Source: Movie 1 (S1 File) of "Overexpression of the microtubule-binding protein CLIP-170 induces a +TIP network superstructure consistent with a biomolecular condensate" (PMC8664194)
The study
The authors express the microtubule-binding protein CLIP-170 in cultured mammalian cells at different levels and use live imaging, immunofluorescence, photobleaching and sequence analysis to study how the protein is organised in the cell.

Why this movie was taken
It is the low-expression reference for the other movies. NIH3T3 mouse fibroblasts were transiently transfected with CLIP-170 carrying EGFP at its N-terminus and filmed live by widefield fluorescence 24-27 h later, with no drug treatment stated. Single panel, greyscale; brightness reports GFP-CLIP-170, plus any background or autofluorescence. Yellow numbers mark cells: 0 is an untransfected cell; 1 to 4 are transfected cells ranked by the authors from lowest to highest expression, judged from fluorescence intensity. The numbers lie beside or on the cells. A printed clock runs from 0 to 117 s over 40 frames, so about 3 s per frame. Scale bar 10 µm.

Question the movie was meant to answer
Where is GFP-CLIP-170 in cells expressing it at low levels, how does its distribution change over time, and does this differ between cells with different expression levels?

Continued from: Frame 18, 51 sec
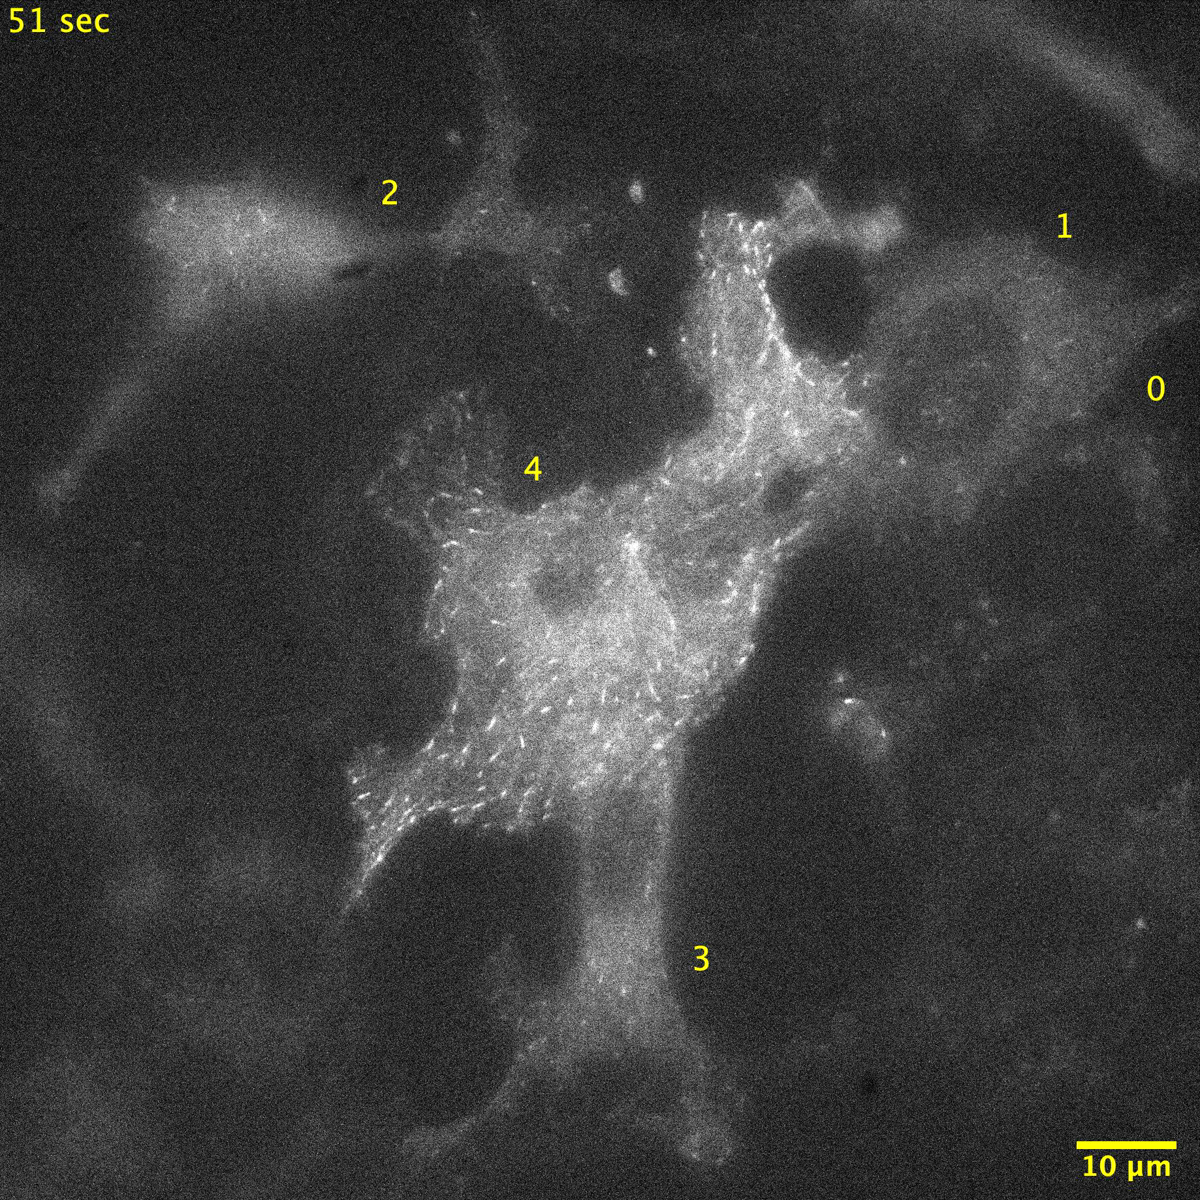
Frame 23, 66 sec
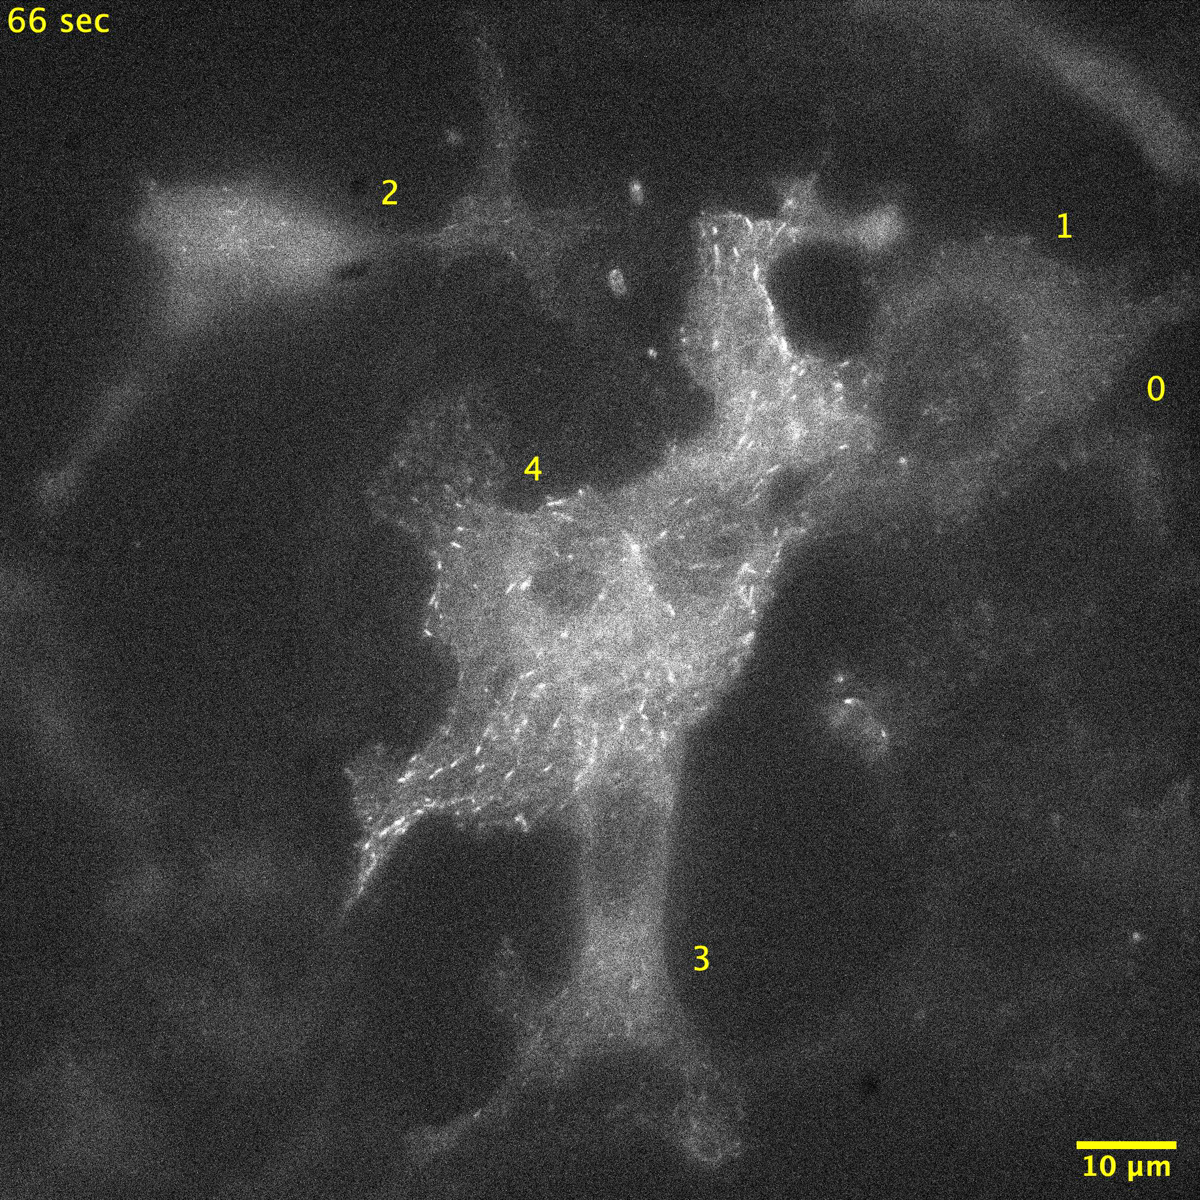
Cell 4 is close to a steady state: its plus ends keep growing outward at about 0.16 µm/s, while the number and length of comets and the haze stay nearly the same, apart from a few per cent dimming that bleaching could explain. Neither long coated microtubules nor lasting patches build up. Two small dash-like marks outside its right margin keep their place throughout, so they are probably debris and show that the comet movement is real.

Below the presumed centrosome the path now holds a short streak and a separate dash, each moving away, as successive comets would. Near the right margin, dashes trace a small hook: some come in from the interior while others run along the edge, so the hook is where routes meet. Others line the upper edge and, in the lower-left protrusion, form converging rows toward the tip.

Cell 2 still sends dashes out from its centre, and cell 3's remain countable and mobile, moving at about 0.2 µm/s. In cell 1 the dash that set off at 42 s has covered more than 7 µm and is entering the thin process, at nearly 0.3 µm/s. The faint specks over its nucleus stay in place, so they are not comets.

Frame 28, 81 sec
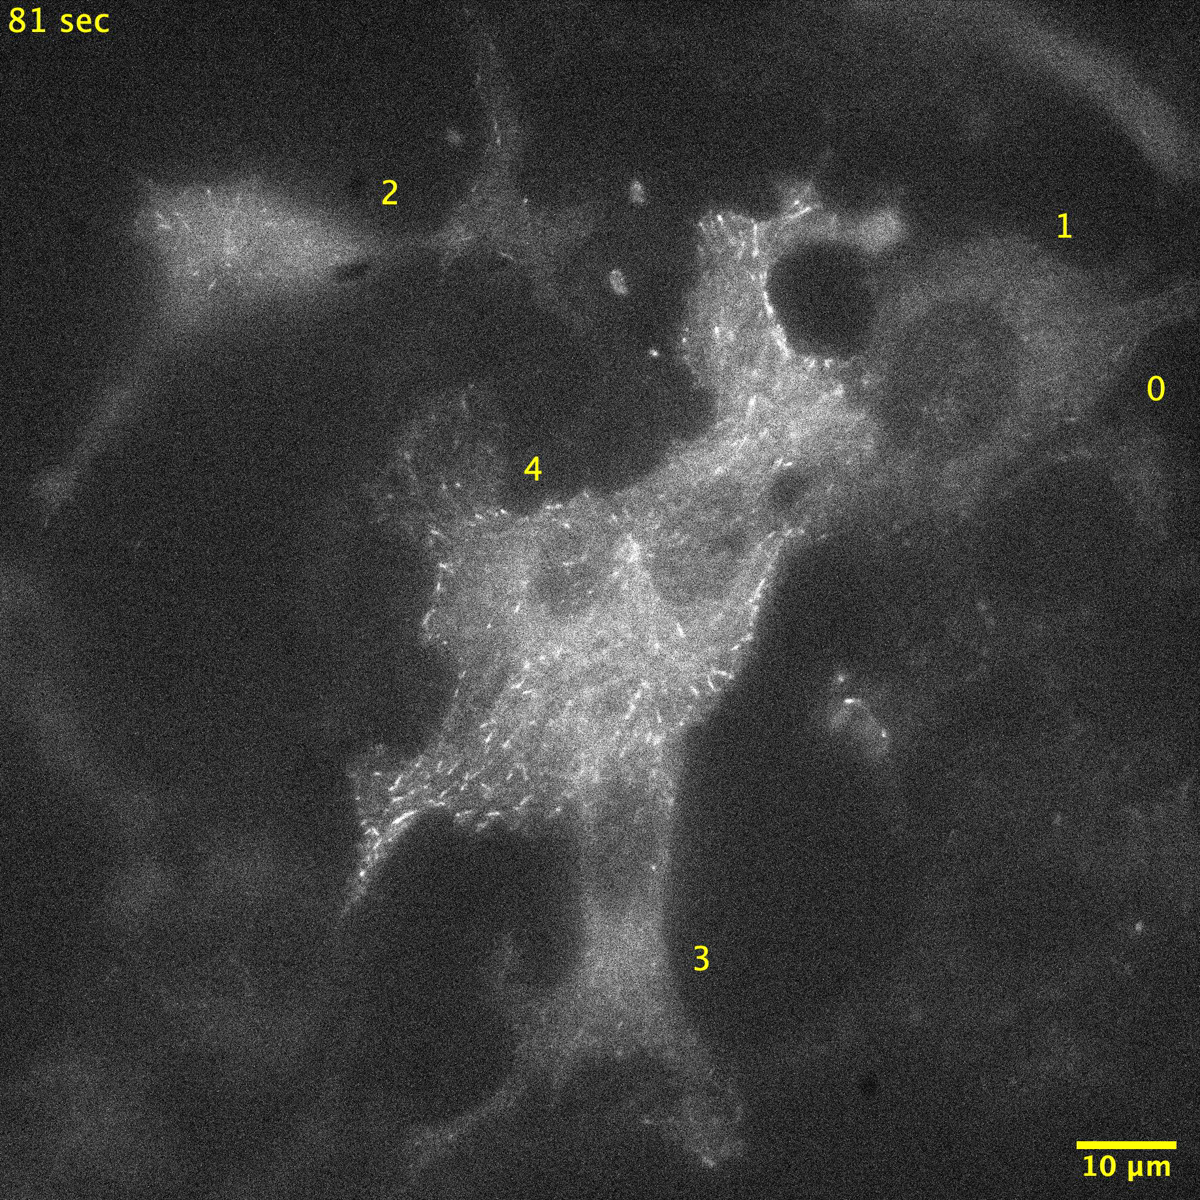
Cell 4's microtubules form a radial array centred on the bright spot between the two rounded dim areas. The spot stays put while dashes leave it in changing directions: toward the upper edge, in short streaks around it, and now along two diverging arms into the lower cell body. Nearly all the ends followed between 66 and 81 s move away from it, which makes a centrosome the best explanation, though there is still no centrosome marker.

Growth toward the cortex also shows well. Around 75 s a loose fan of dashes lies inside the lower-right margin, and by 81 s several have advanced about 2 µm and sit close to the edge, pointing at it. This is a group of plus ends arriving. Higher on that margin, the hook has gone and dashes run in file along the edge, so it was a chance meeting of routes rather than a lasting structure.

Cell 2 shows clear short dashes at its far end, as expected of ends that left its own centre, and cell 3's dashes run down its neck and body at about 0.2 µm/s. In cell 1 a second faint dash heads for the thin process, so tracking there was not a single event; its nuclear specks stay in place.

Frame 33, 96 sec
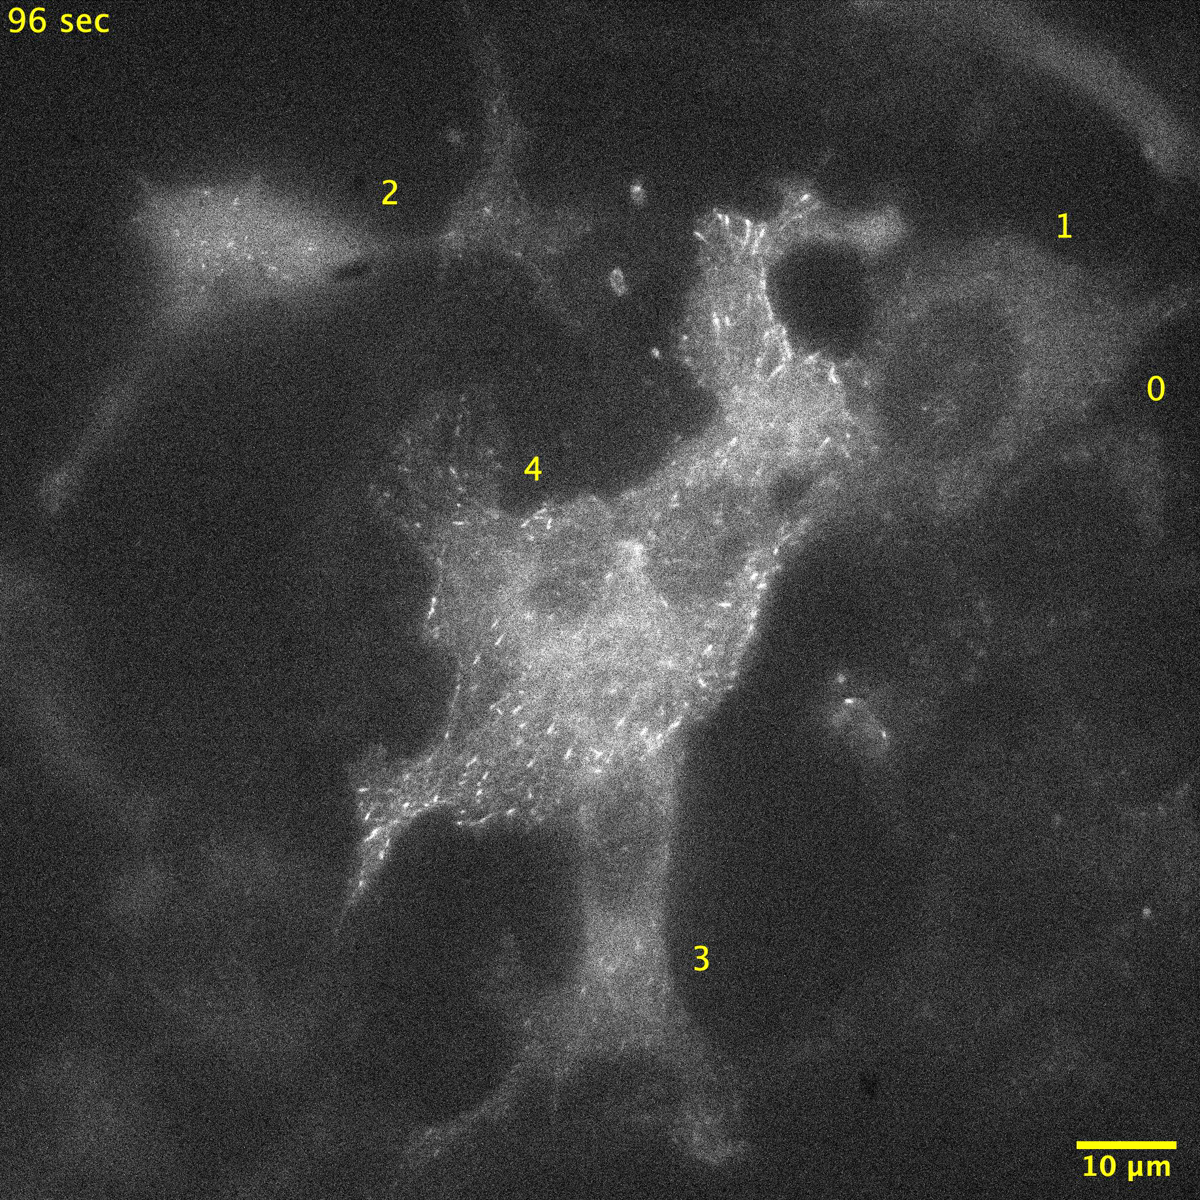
Cell 4's plus ends keep reaching different parts of the cortex. At the tip of the upper protrusion, GFP-CLIP-170 forms several parallel streaks that have moved up to the edge over the preceding seconds, so a group of ends is growing in together. Beside the gap near cell 1, part of the row has opened into forked and crossing streaks, as expected if several microtubules share that route and then diverge.

The group that reached the lower-right margin at 81 s lasted there only a few seconds, probably because growth stopped or the ends turned at the cortex, while other dashes moved on toward the overlap with cell 3. In NIH3T3 cells followed with EB1, growth slows and catastrophes become more frequent near the margin [PMC4962100]. Higher on that margin, a hook briefly returned around 90 s as a dash curved in from the interior, then broke into dashes; it is transient but recurrent, perhaps a reused curved route.

The arms from the presumed centrosome have faded while its spot persists. Comet length is unchanged overall.

Cell 2's short dashes still radiate from its centre, and cell 3 sends dots down its body. In cell 1 the second dash has reached the thin process by about 93 s; its nuclear specks have not moved.

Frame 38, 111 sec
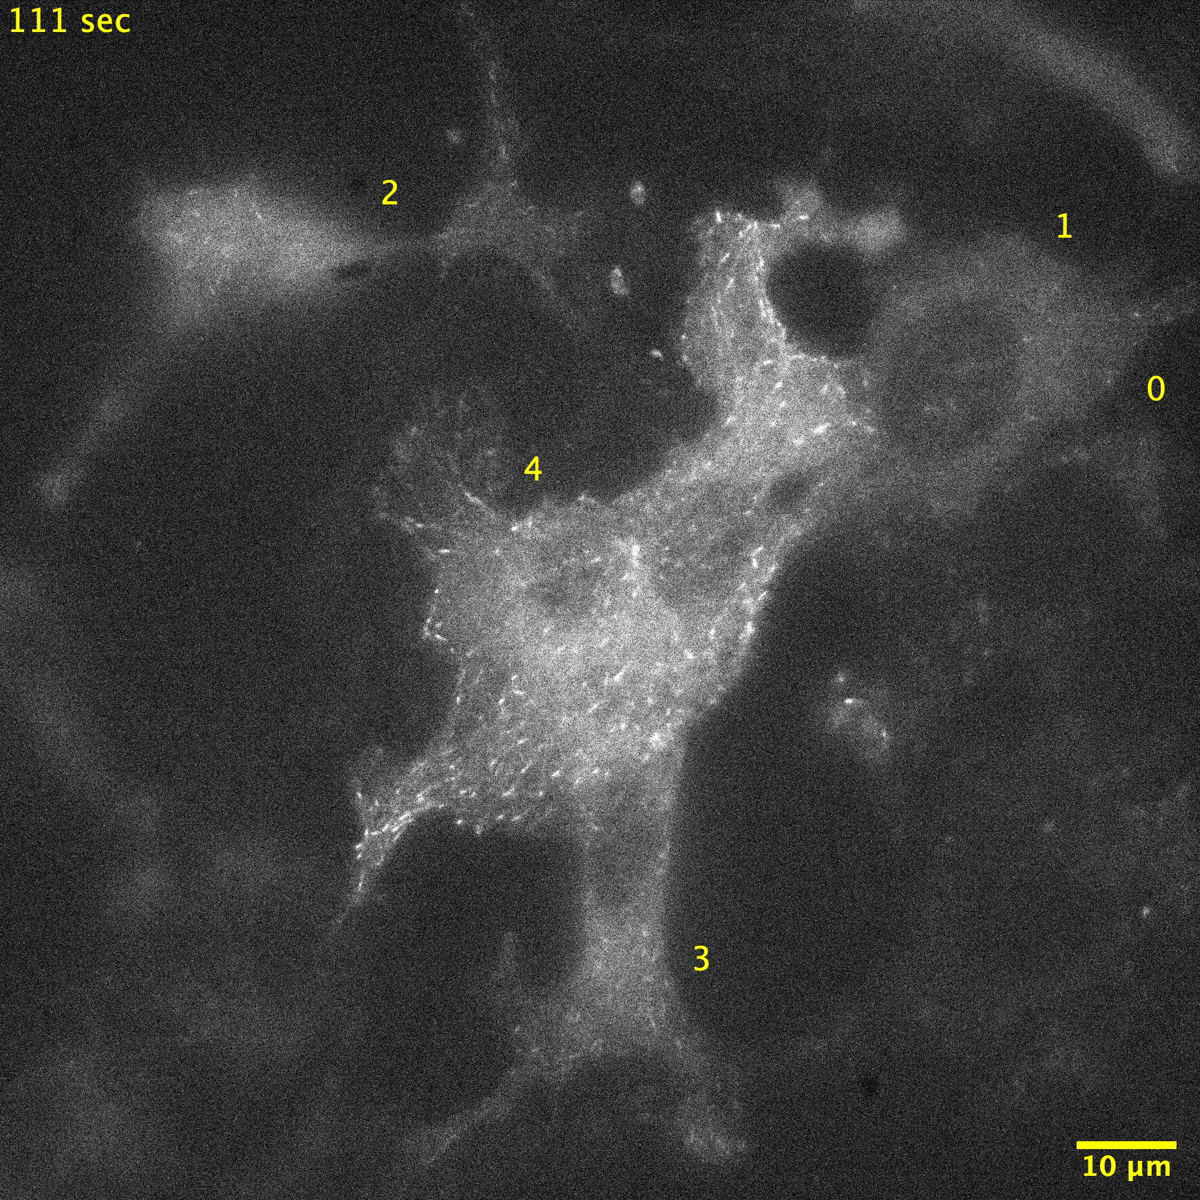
Cell 4's plus ends keep growing along changing routes, while GFP-CLIP-170 shows no lasting build-up in patches. In the upper protrusion, the parallel streaks at the tip have given way to a few dots there and fine lengthwise lines behind them. Those ends probably stopped or turned while others followed, and the lines could be comets in file or weak binding along microtubules. The edge facing the gap again carries a row of dashes, so the forked pattern was temporary.

Streaks now converge at the neck of the thin lobe near label 4, and one bright dash moves up into the lobe at roughly 0.2 µm/s, so ends entering it are funnelled through the neck. On the right margin, several dashes point at the edge around 102 s, but more lie along it afterwards, consistent with ends turning or being replaced. The presumed centrosome stays bright with no clear arms.

Cell 3's dashes still move outward at about 0.2 µm/s, and cell 2's leave its centre as before, though its thick body blurs them. Cell 1 shows a bright speck near its thin process; a faint one there had shifted about 1.5 µm toward the process since 99 s, so it may be another comet, though one speck is weak evidence.

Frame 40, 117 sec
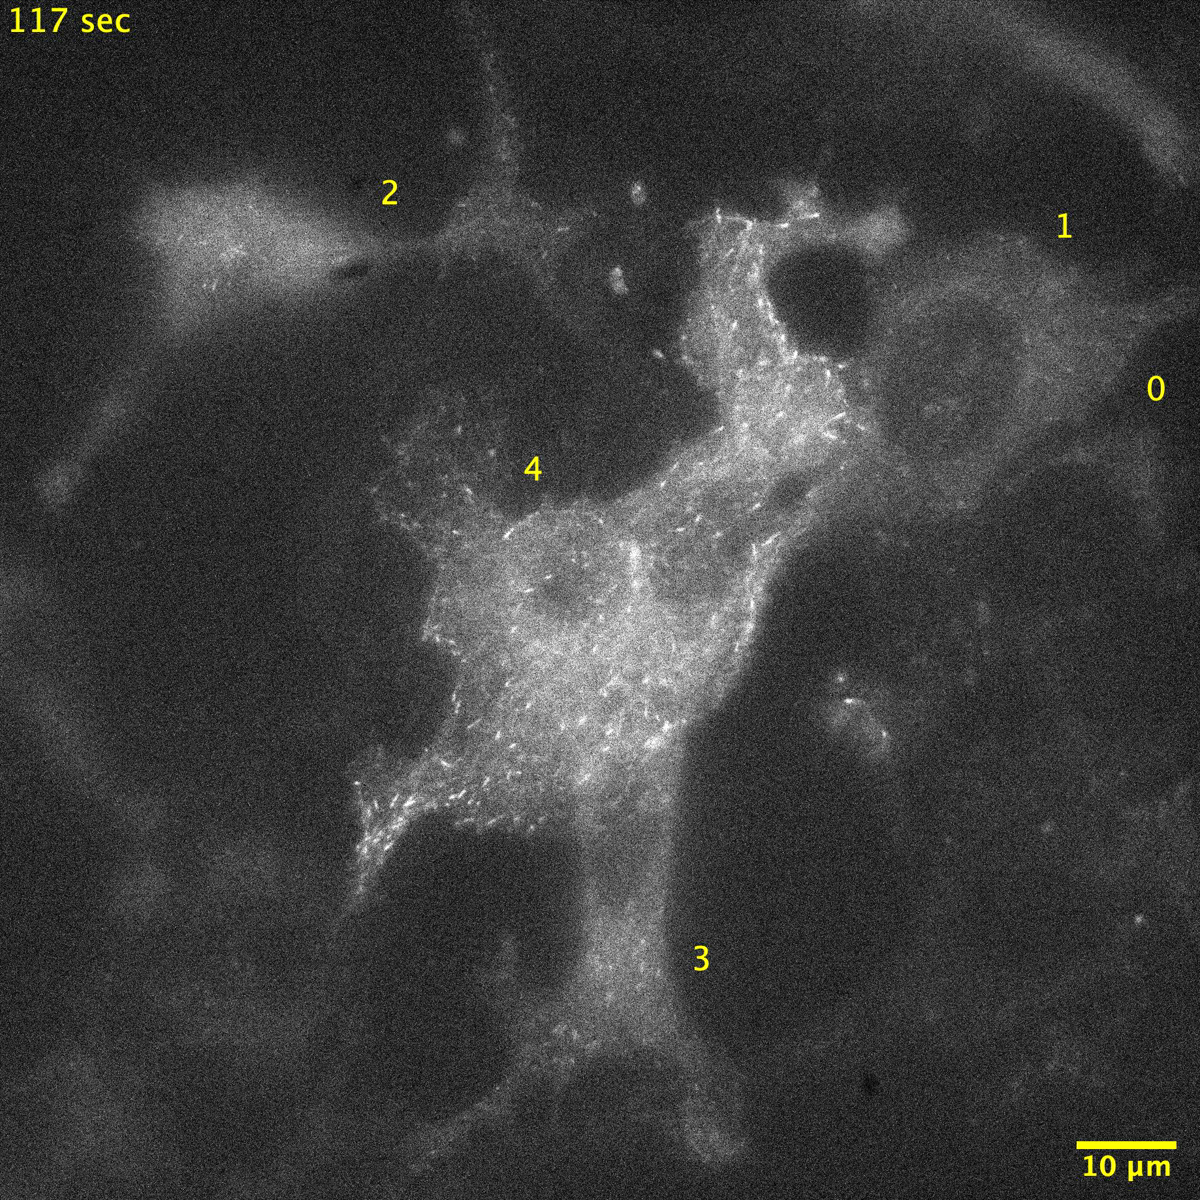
Cell 4 ends the movie as it began, with plus ends growing outward through a stable array and GFP-CLIP-170 travelling with them. The bright dash that stood at the neck of the thin lobe has moved further in, and the streaks that converged there have separated into dots, as expected if funnelled ends spread out. On the right margin the dashes again join into a hooked line, supporting a reused curved route. The presumed centrosome persists with a short streak below it, and separate dashes now show over both presumed nuclei, probably on microtubules passing above or below them.

Cell 2's body has a cluster of short dashes amid haze and cell 3 keeps small mobile dots; cell 1 is again mostly haze, with no moving dash in these last seconds.

Over 117 s, no cell builds lasting patches or permanently coated bundles. Comets are brightest and most numerous in cell 4, but cells 2 and 3 and occasionally cell 1 show dashes moving outward at 0.15-0.3 µm/s. The behaviour is therefore shared across this range of expression. Brightness, thickness and focus prevent attributing the difference in number to expression alone.

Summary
CLIP-170 exchanges between the cytosol and growing microtubule ends, where other work shows that it binds EB1 and tubulin [PMC3303835]. In cell 4, GFP-CLIP-170 occupies both pools from 0 s: short dashes about 1-2.5 µm long, which are plus-end comets, and a diffuse haze. Most comets do not vanish between frames; they glide outward, typically 0.3-0.6 µm per 3 s (about 0.1-0.25 µm/s), many for 10-30 s. The cell outline barely changes, so growth continually refills a stable array. The label fades once an end has passed or stopped, as with the curved streak that lengthened to nearly 6 µm by 9 s and was gone by 21 s.

The tracks radiate from a steady bright spot between two dim areas, probably the centrosome. Comets in file repeatedly use the edge facing the gap beside cell 1 (21, 51, 117 s), with a temporary fork at 96 s. Groups of ends arrive at the lower-right margin at 81 s and at the tip of the upper protrusion by 96 s, then disappear within seconds. Cell 2 has its own radial array, cell 3 sends comets from its neck into its processes, and cell 1 shows occasional ones (42-72 s, 75-93 s). No lasting patches or permanently coated bundles build up.

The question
The movie answers most of this. Location: GFP-CLIP-170 lies in comets and a diffuse pool in cell 4 (0, 21, 51, 96 and 117 s), and in fewer, fainter comets in cells 2 and 3 and occasionally cell 1. Change over time: the comets move outward while their number, length and the haze stay nearly constant to 117 s, apart from slight dimming. Plus-end tracking is therefore shown by directed movement, although crowding still hides many individual ends. Differences between cells: the same behaviour occurs at all four levels, at about 0.15-0.3 µm/s, so higher expression in this range does not change the pattern. Whether it changes comet number is unresolved, because brightness, focus and thickness differ between cells.

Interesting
Cell 4's bright spot is the focus of almost all outward tracks, and about nine times as many ends move away from it as toward it. A centrosome in a cell that may be binucleate is the best reading, and I am fairly confident; a junction between overlapping cells would not give this pattern. Gamma-tubulin and DNA labels would settle both points.

Plus ends reuse routes: the gap-facing edge is marked for most of the movie, successive comets follow one path below the spot (about 36-66 s), and the hook on the right margin returns (66, 90, 117 s). Bundles or cortical guidance could cause this. Recurrence is certain, the cause is not; faster imaging with a tubulin label would test it.

Some ends trail long streaks: nearly 6 µm in cell 4 at 9 s, on one of its fastest ends, and 3-4 µm in cell 2 (21, 39, 90 s). Faster growth, slower release of CLIP-170, or several comets in line could explain them. Confidence is moderate for cell 4, where one end was followed, and low for cell 2, where focus varies; TIRF imaging with tubulin and EB1 labels would separate these.

